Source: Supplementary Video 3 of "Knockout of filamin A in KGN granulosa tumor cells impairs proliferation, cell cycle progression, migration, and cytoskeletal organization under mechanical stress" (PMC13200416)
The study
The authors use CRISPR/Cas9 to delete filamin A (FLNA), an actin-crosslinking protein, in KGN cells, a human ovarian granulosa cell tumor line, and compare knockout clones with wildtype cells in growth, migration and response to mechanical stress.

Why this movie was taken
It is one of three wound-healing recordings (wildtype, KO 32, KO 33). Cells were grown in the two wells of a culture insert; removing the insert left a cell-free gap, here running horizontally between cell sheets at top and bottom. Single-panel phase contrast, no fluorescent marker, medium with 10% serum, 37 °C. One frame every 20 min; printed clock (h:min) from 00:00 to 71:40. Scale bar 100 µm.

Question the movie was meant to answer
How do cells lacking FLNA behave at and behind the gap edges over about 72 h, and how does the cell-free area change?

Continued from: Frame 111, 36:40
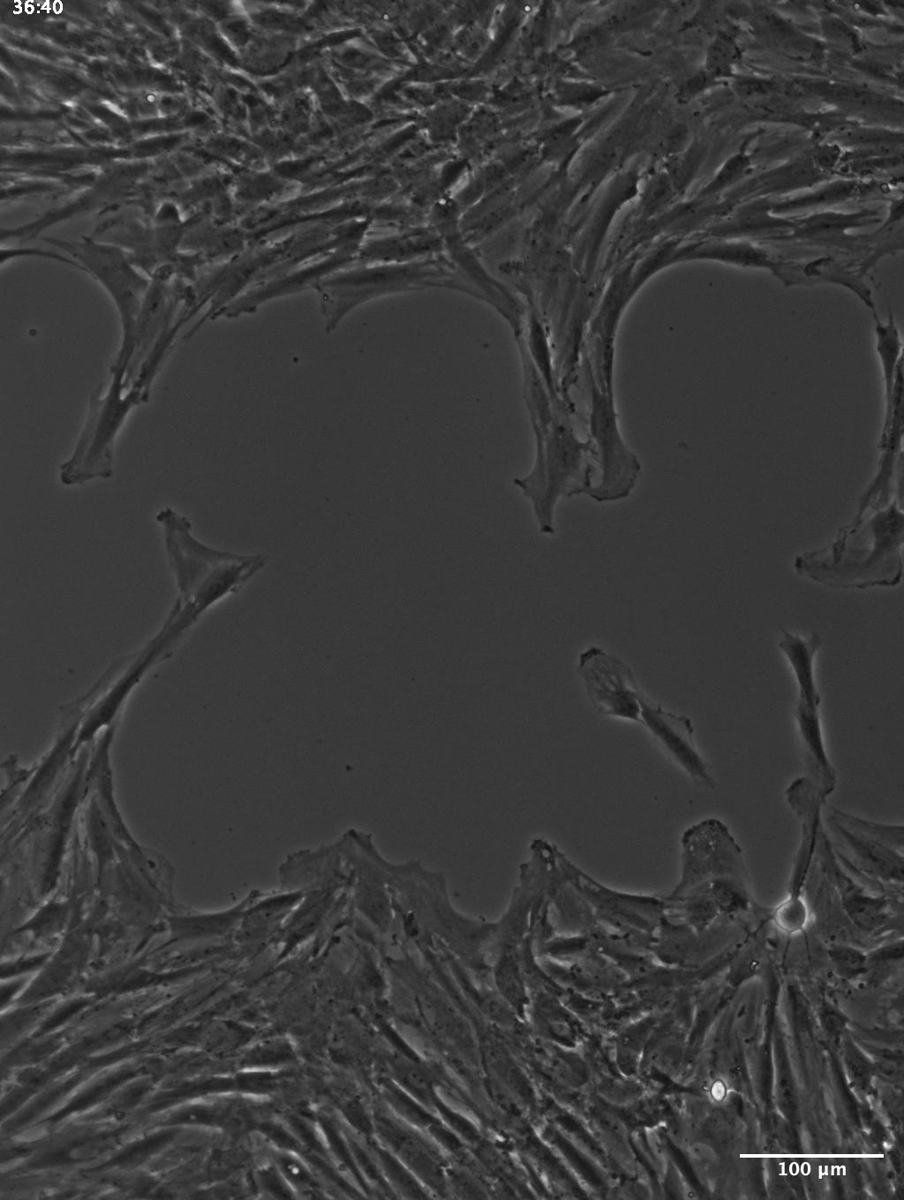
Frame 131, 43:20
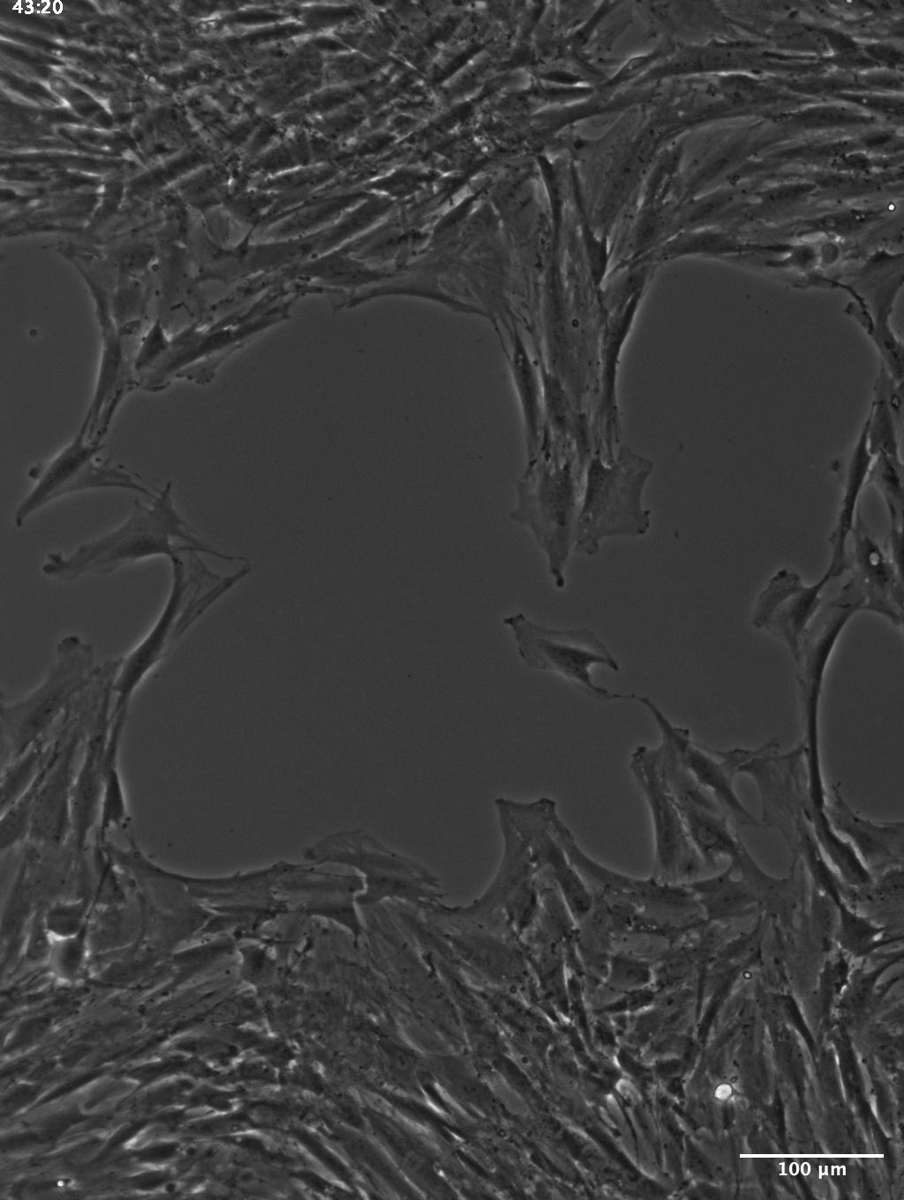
The two sheets are now linked: the gap begins closing by bridging rather than by an even advance. At the upper right, the finger's front cell rounds at 38:20, is two-bodied by 38:40 and re-spreads with a broad lamella by 39:00, so division feeds the coming link. By 41:00 that lamella meets the column formed by the second escapee's daughters, and by 43:20 a continuous strand spans the gap; its narrow, bowed outline suggests that it bears tension. New cell-cell adhesion probably holds it together, whether or not filamin A is absent.

On the left, the opposing leaders come into contact at about 39:00-40:00, but both swing sideways. A thin process still touches the other cell's fan at 43:20. This resembles contact-induced repolarisation, although slipping past each other is also possible.

The first escapee's rear daughter reaches back and joins a lower-edge protrusion, while a lengthening thread still tethers its sister. The sister's tip is roughly 40 µm from the central upper finger, which has gained about 35 µm.

The concave borders between fingers still barely move; central lower-edge cells lose their broad lamella and stretch along the front. One small bright body behind the lower edge stays round throughout, too long for ordinary mitosis, and is probably dead.

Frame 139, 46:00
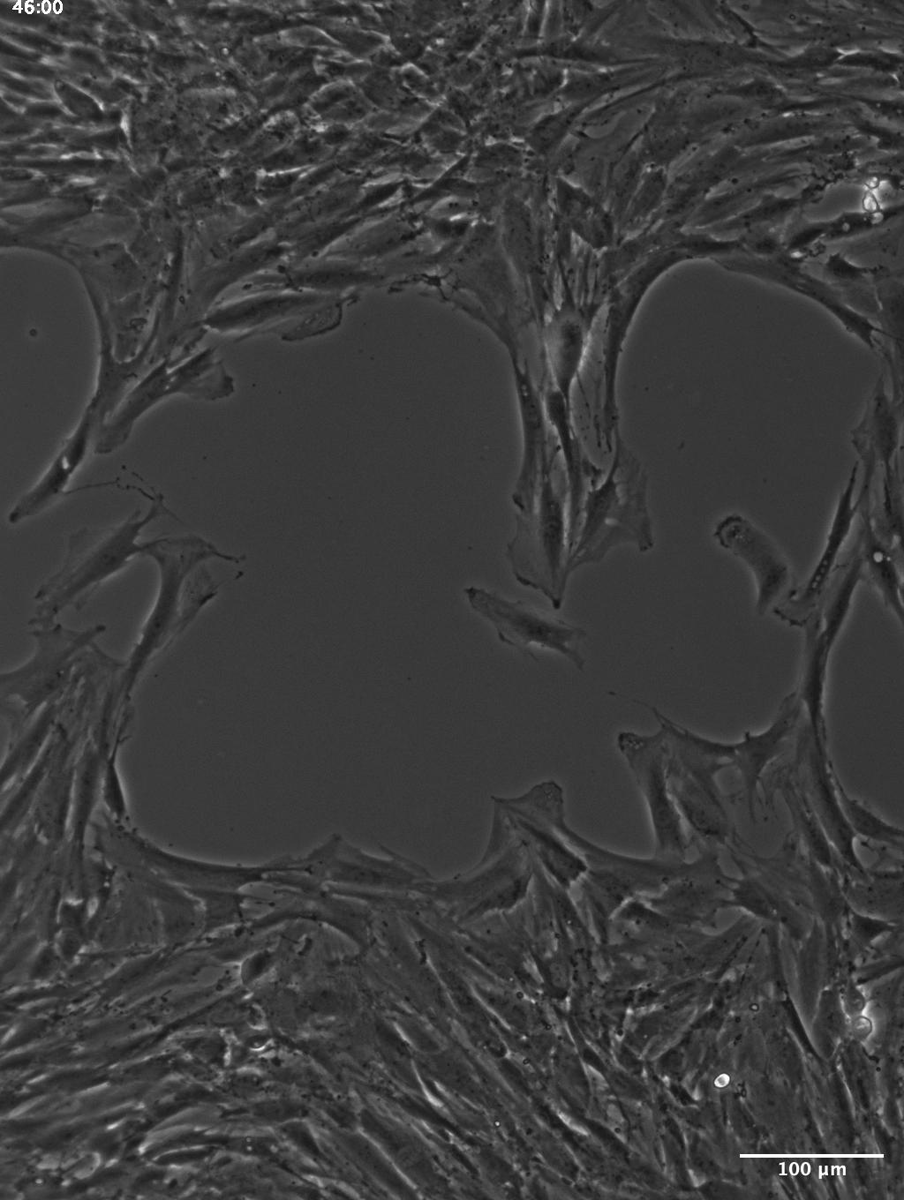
Dividing leaders keep the fingers going while the arcs between them barely move. The upper-left leader rounds by 44:20, leaving a retraction fibre to the opposing cell, and is two-bodied by 44:40. By 46:00 the daughter cells have re-spread end to end along roughly their mother's old axis and refilled the finger tip. Retained adhesions and retraction fibres probably guide this recovery, as in other cultured cells (PMC7614879). The fibre still spans to the opposing cell, so contact survives mitosis as a thread. Brief roundings in both sheets are consistent with further divisions.

The first escapee's forward daughter loses its tether between 43:40 and 44:20, then moves about 35 µm. It now lies at or nearly touching the central upper finger, which has gained about 15 µm, so a second bridge may be forming.

On the right, a fan-bearing cell on the side of the bridge turns a blunt lobe into the gap from 44:00, and its rear has all but separated from the strand by 45:40. The bridge itself holds, so this weak side attachment can loosen without breaking the main strand.

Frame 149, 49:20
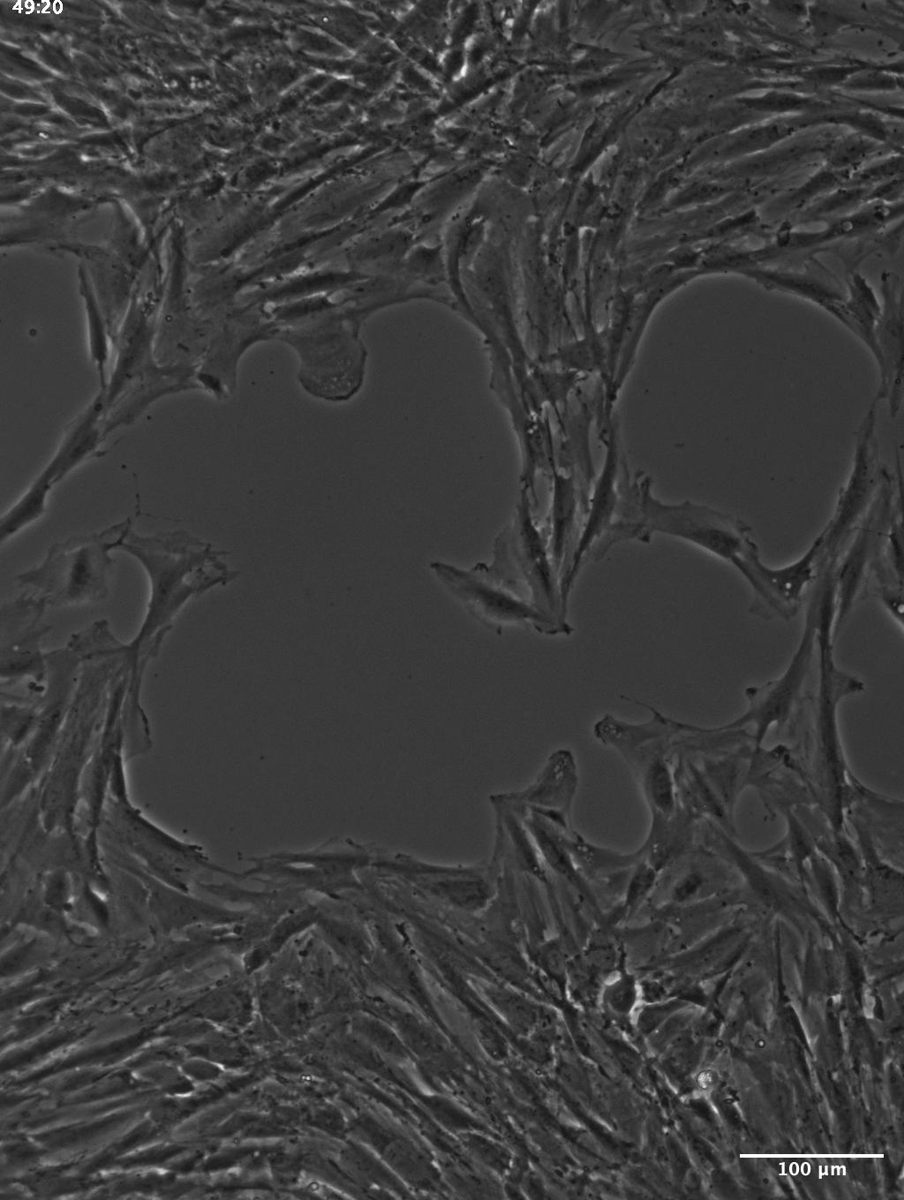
Side contacts between fingers and loose cells are now dividing the gap into separate holes. The cell that left the right-hand bridge turns its blunt lobe toward the central upper finger. By 49:20 it stretches between them, its front meeting the finger's fan and its rear back against the bridge, so it closes off a hole under the upper arc. Its earlier detachment was therefore temporary. The first escapee's forward daughter also reaches the finger's tip by about 48:20, apparently rejoining the upper sheet.

The finger sustains this while its cells round up in turn: one in its shaft at 46:40, then one at its tip at 47:00, which is probably two-bodied by 47:40 and re-spread by 48:20. The tip itself gains little ground.

One cell in the stalled upper-left arc pushes out a broad lamella by about 40 µm, so these edges can still protrude. Nearby, the thread between the left-hand leaders appears to have parted, leaving a beaded remnant on the lower cell; that contact never matured into a bridge.

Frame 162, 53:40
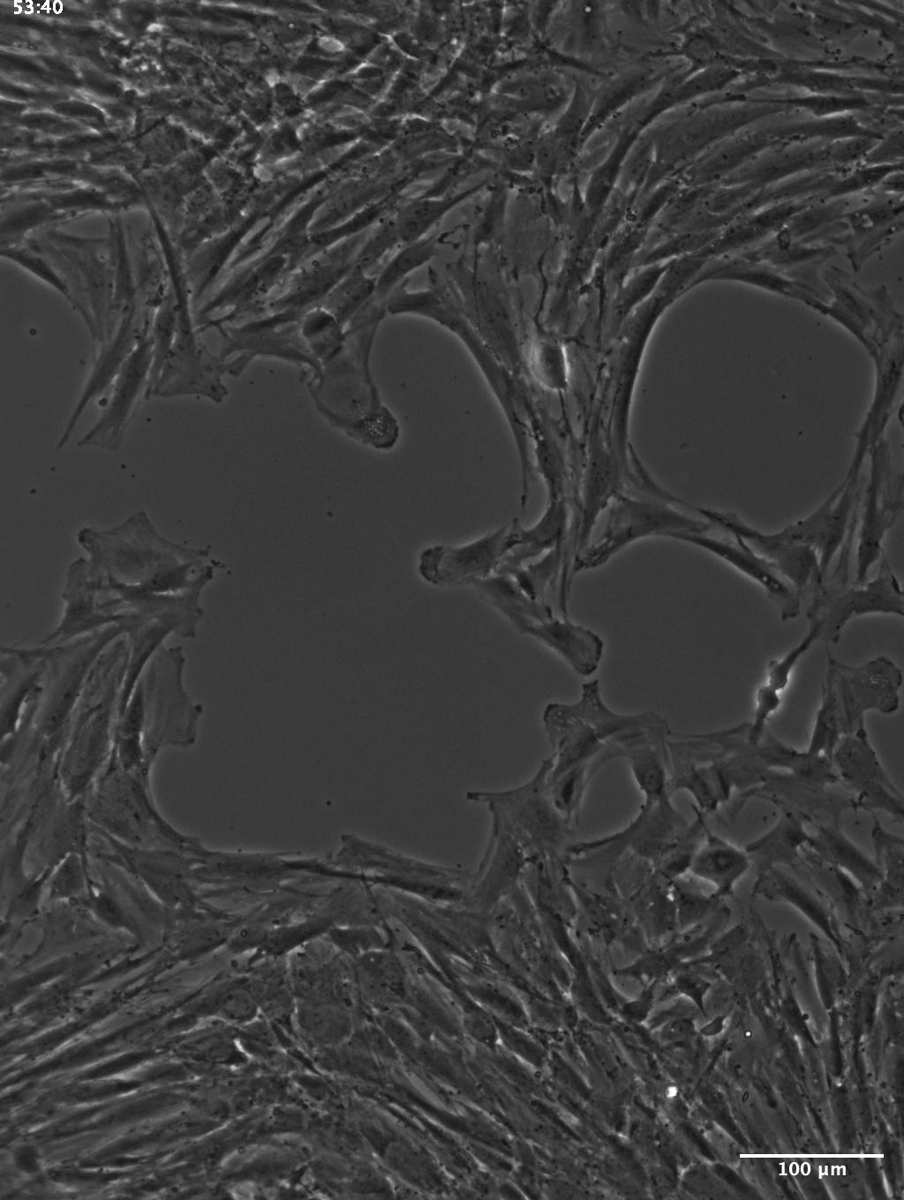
The central finger and lower sheet are closing on each other while the older right-hand bridge loses its first strand. The first escapee's forward daughter rounds beside the finger tip at 50:40-51:00 and re-spreads by 51:40, apparently as two cells, with one blunt lobe facing open gap. The neighbouring finger-tip cell keeps its fan throughout and extends it to about 10 µm from a lower-edge fan, whose cells have joined side to side around a small hole.

In the right-hand bridge, a slit opens and the original strand thins to beaded threads that part by about 52:20, but a flanking cell holds the span. At 53:20 that cell is a sphere slung between two thin fibres, and at 53:40 it is knotted and apparently two-lobed, so it is probably dividing while it carries the link.

The lamella from the stalled upper-left arc gains roughly 35 µm, drawing out into a narrow-necked lobe. Below it, paired round cells at 50:00 have flattened by 51:20, consistent with division filling in the lower-left column. The opposing upper finger's front cell pulls away toward the edge of view; its link narrows from 50:20, and by 51:20 the finger ends in a beaded point, so that link has probably snapped.

The enclosed right-hand hole loses only about a tenth of its area, so its smooth arcs may bear tension without closing it quickly.

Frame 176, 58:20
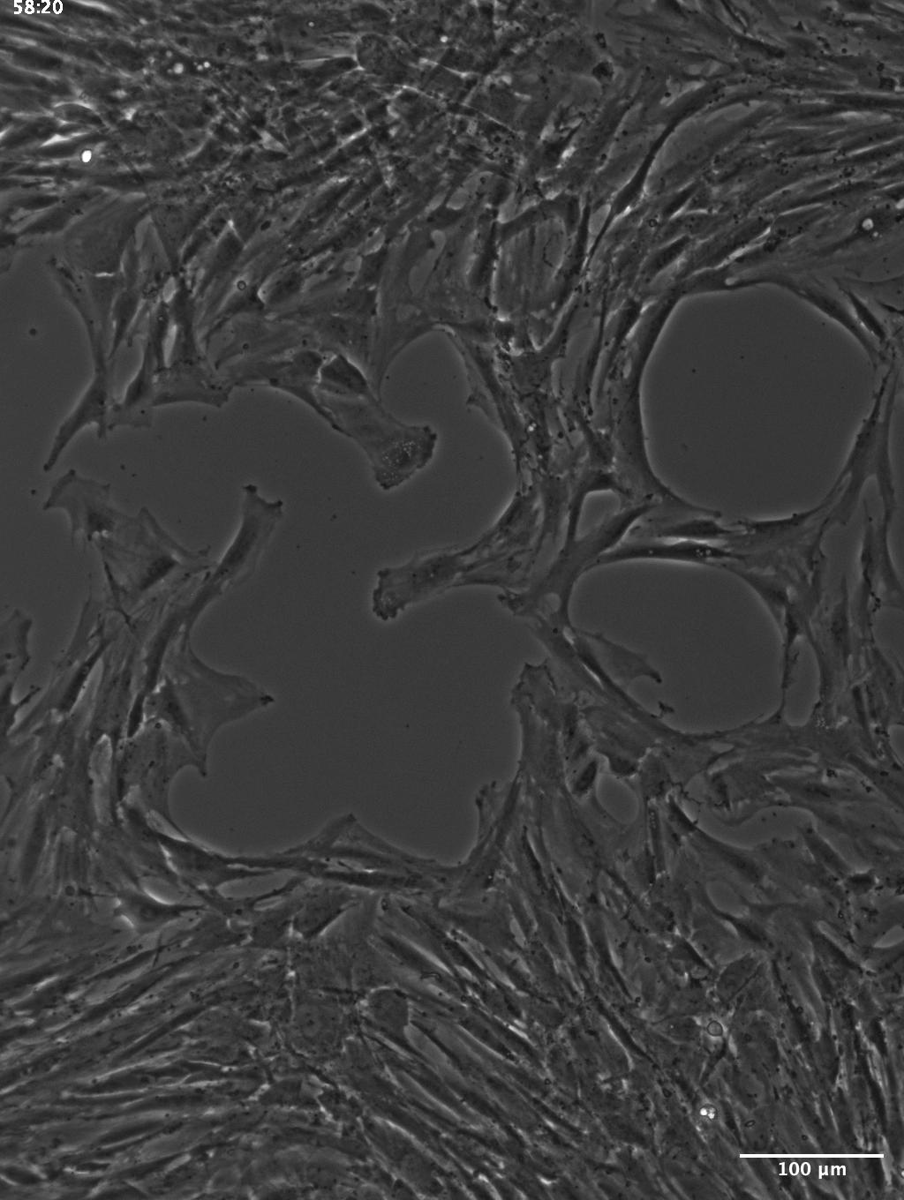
The sheets now have a second lasting bridge, so small gaps are sealing while large ones become tense rings. The central finger-tip cell's fan touches the lower-edge fan by about 54:20, and by 56:40-57:40 a slender strand joins the finger to the lower sheet, enclosing another hole. New adhesions probably carry this link. In the right-hand bridge, the rounded, knotted cell is a slender strand again by 54:00-54:20, so the link survived what was probably a division, and a second strand lies beside it by 55:40.

The small lower-edge hole loses about 70% of its area, but the large right-hand hole less than a tenth. Any contractile cable along its smooth rim evidently does not close it quickly.

To the left, cells still protrude. A lower-left cell converts a corner into a blunt-tipped stalk about 60 µm farther on, mostly after 56:00, and the upper-left lobe gains about 30 µm as its neck broadens, probably as followers spread in. In the upper-left finger a cell rounds at 55:00 and re-spreads by 56:20, and another beside it turns bright at 56:40 and looks paired by 57:20, so division probably again supplies the front.

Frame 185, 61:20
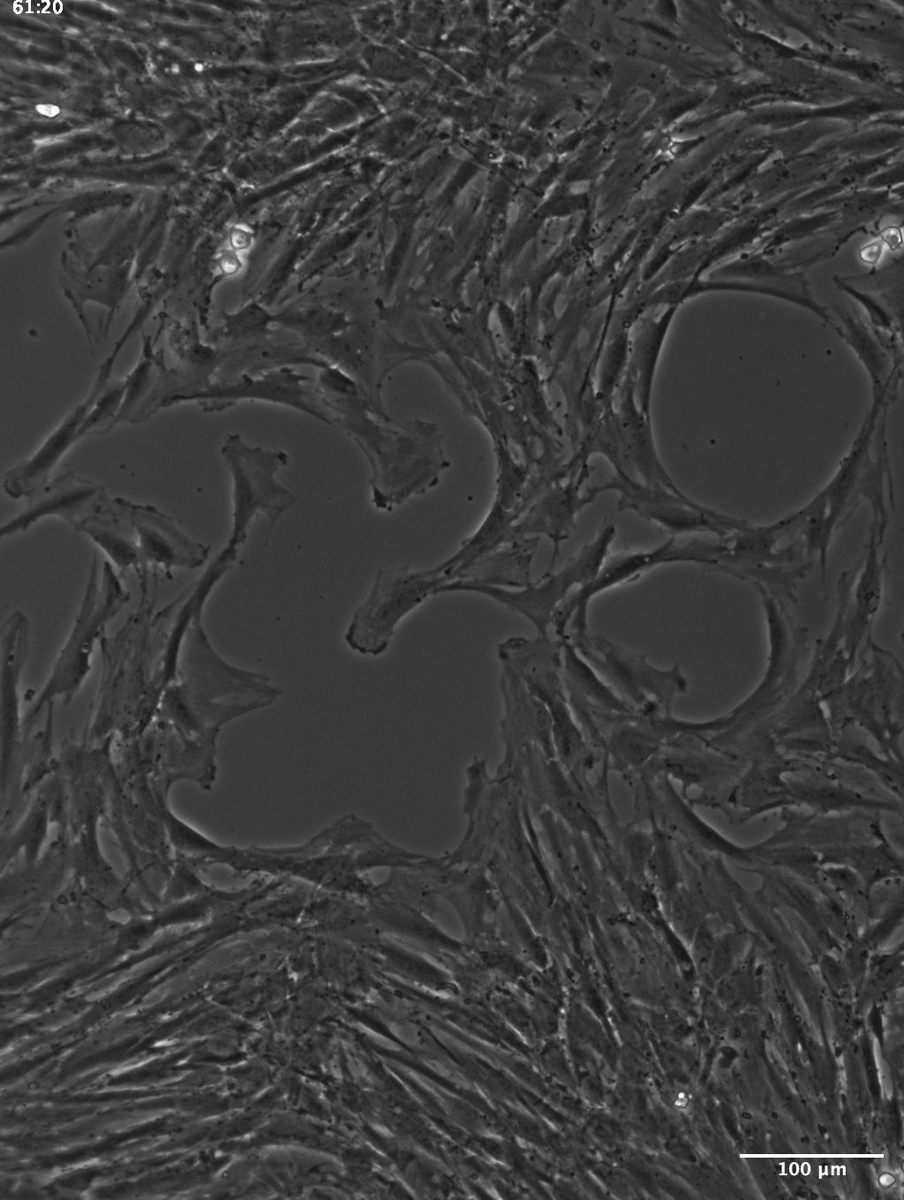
Division and local crawling now do most of the gap filling, while the smoothest ring stays nearly stalled. In the right-hand hole enclosed by the newer bridge, a cell still protrudes inward and rim cells seal a side slit, so this opening narrows by about 15% across. The smooth upper hole shrinks only slightly, so any tension along its rim still closes it poorly. The newer bridge shortens and broadens as lower-sheet cells crowd up to its base, so its adhesions are holding.

At the top of the lower-left column, a cell rounds by 59:20, is two-bodied by 60:00 and has re-spread as two ruffled cells by 61:20. Brief rounding near the lower-left corner and fresh round pairs in the upper sheet suggest further divisions.

The blunt-tipped stalk gains about 30 µm as its shaft thins, so its front probably outruns its rear. The central finger's free lobe bends toward the lower sheet. The upper-left finger swings sideways alongside an opposing cell, nearly touching it, without a clear new bridge.

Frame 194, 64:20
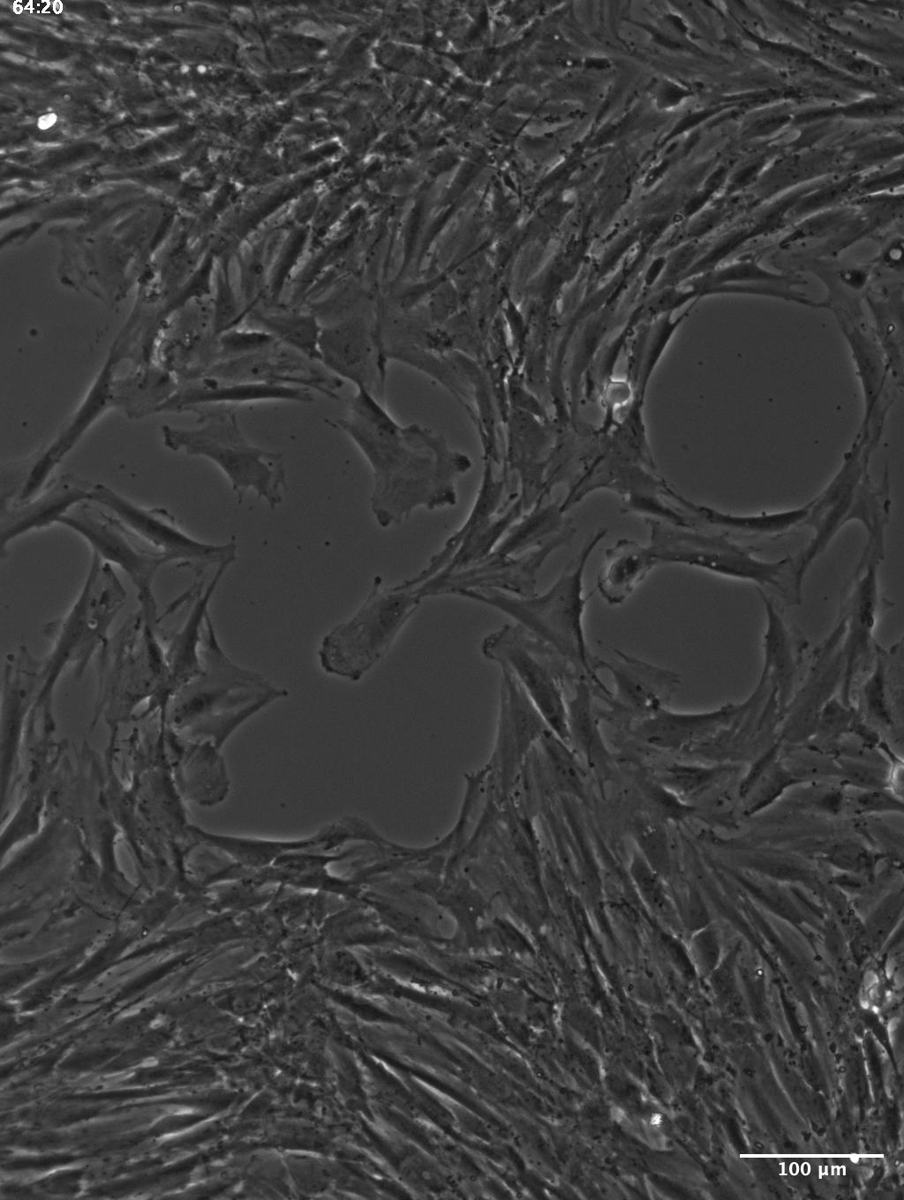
A third lower-sheet cell escapes into the gap, because its front keeps crawling after its rear attachment has thinned too far. The blunt-tipped stalk's tail narrows to a thread by 62:20 and has let go by 62:40. The freed cell spreads a fan but has gained little ground by 64:20, as expected once followers no longer hold its axis.

The upper-left lobe stays tethered yet strains its own base: its ruffles move around the margin as its front reaches within about 10 µm of the central finger's flank, and its neck thins to a narrow, taut shaft. The central finger's free lobe draws its body forward and gains about 20 µm.

A rim cell of the newer hole is a sphere on thin fibres at 63:20, elongates with ruffles at opposite ends at 63:40 and re-spreads by 64:00, leaving a slit in the rim. Mitosis is likely, but I cannot yet resolve two daughters. Round pairs in the upper sheet flatten by 62:00, supporting division there. The smooth upper hole still shrinks only slightly, while a broad new lamella fills the corner below the lower-left column.

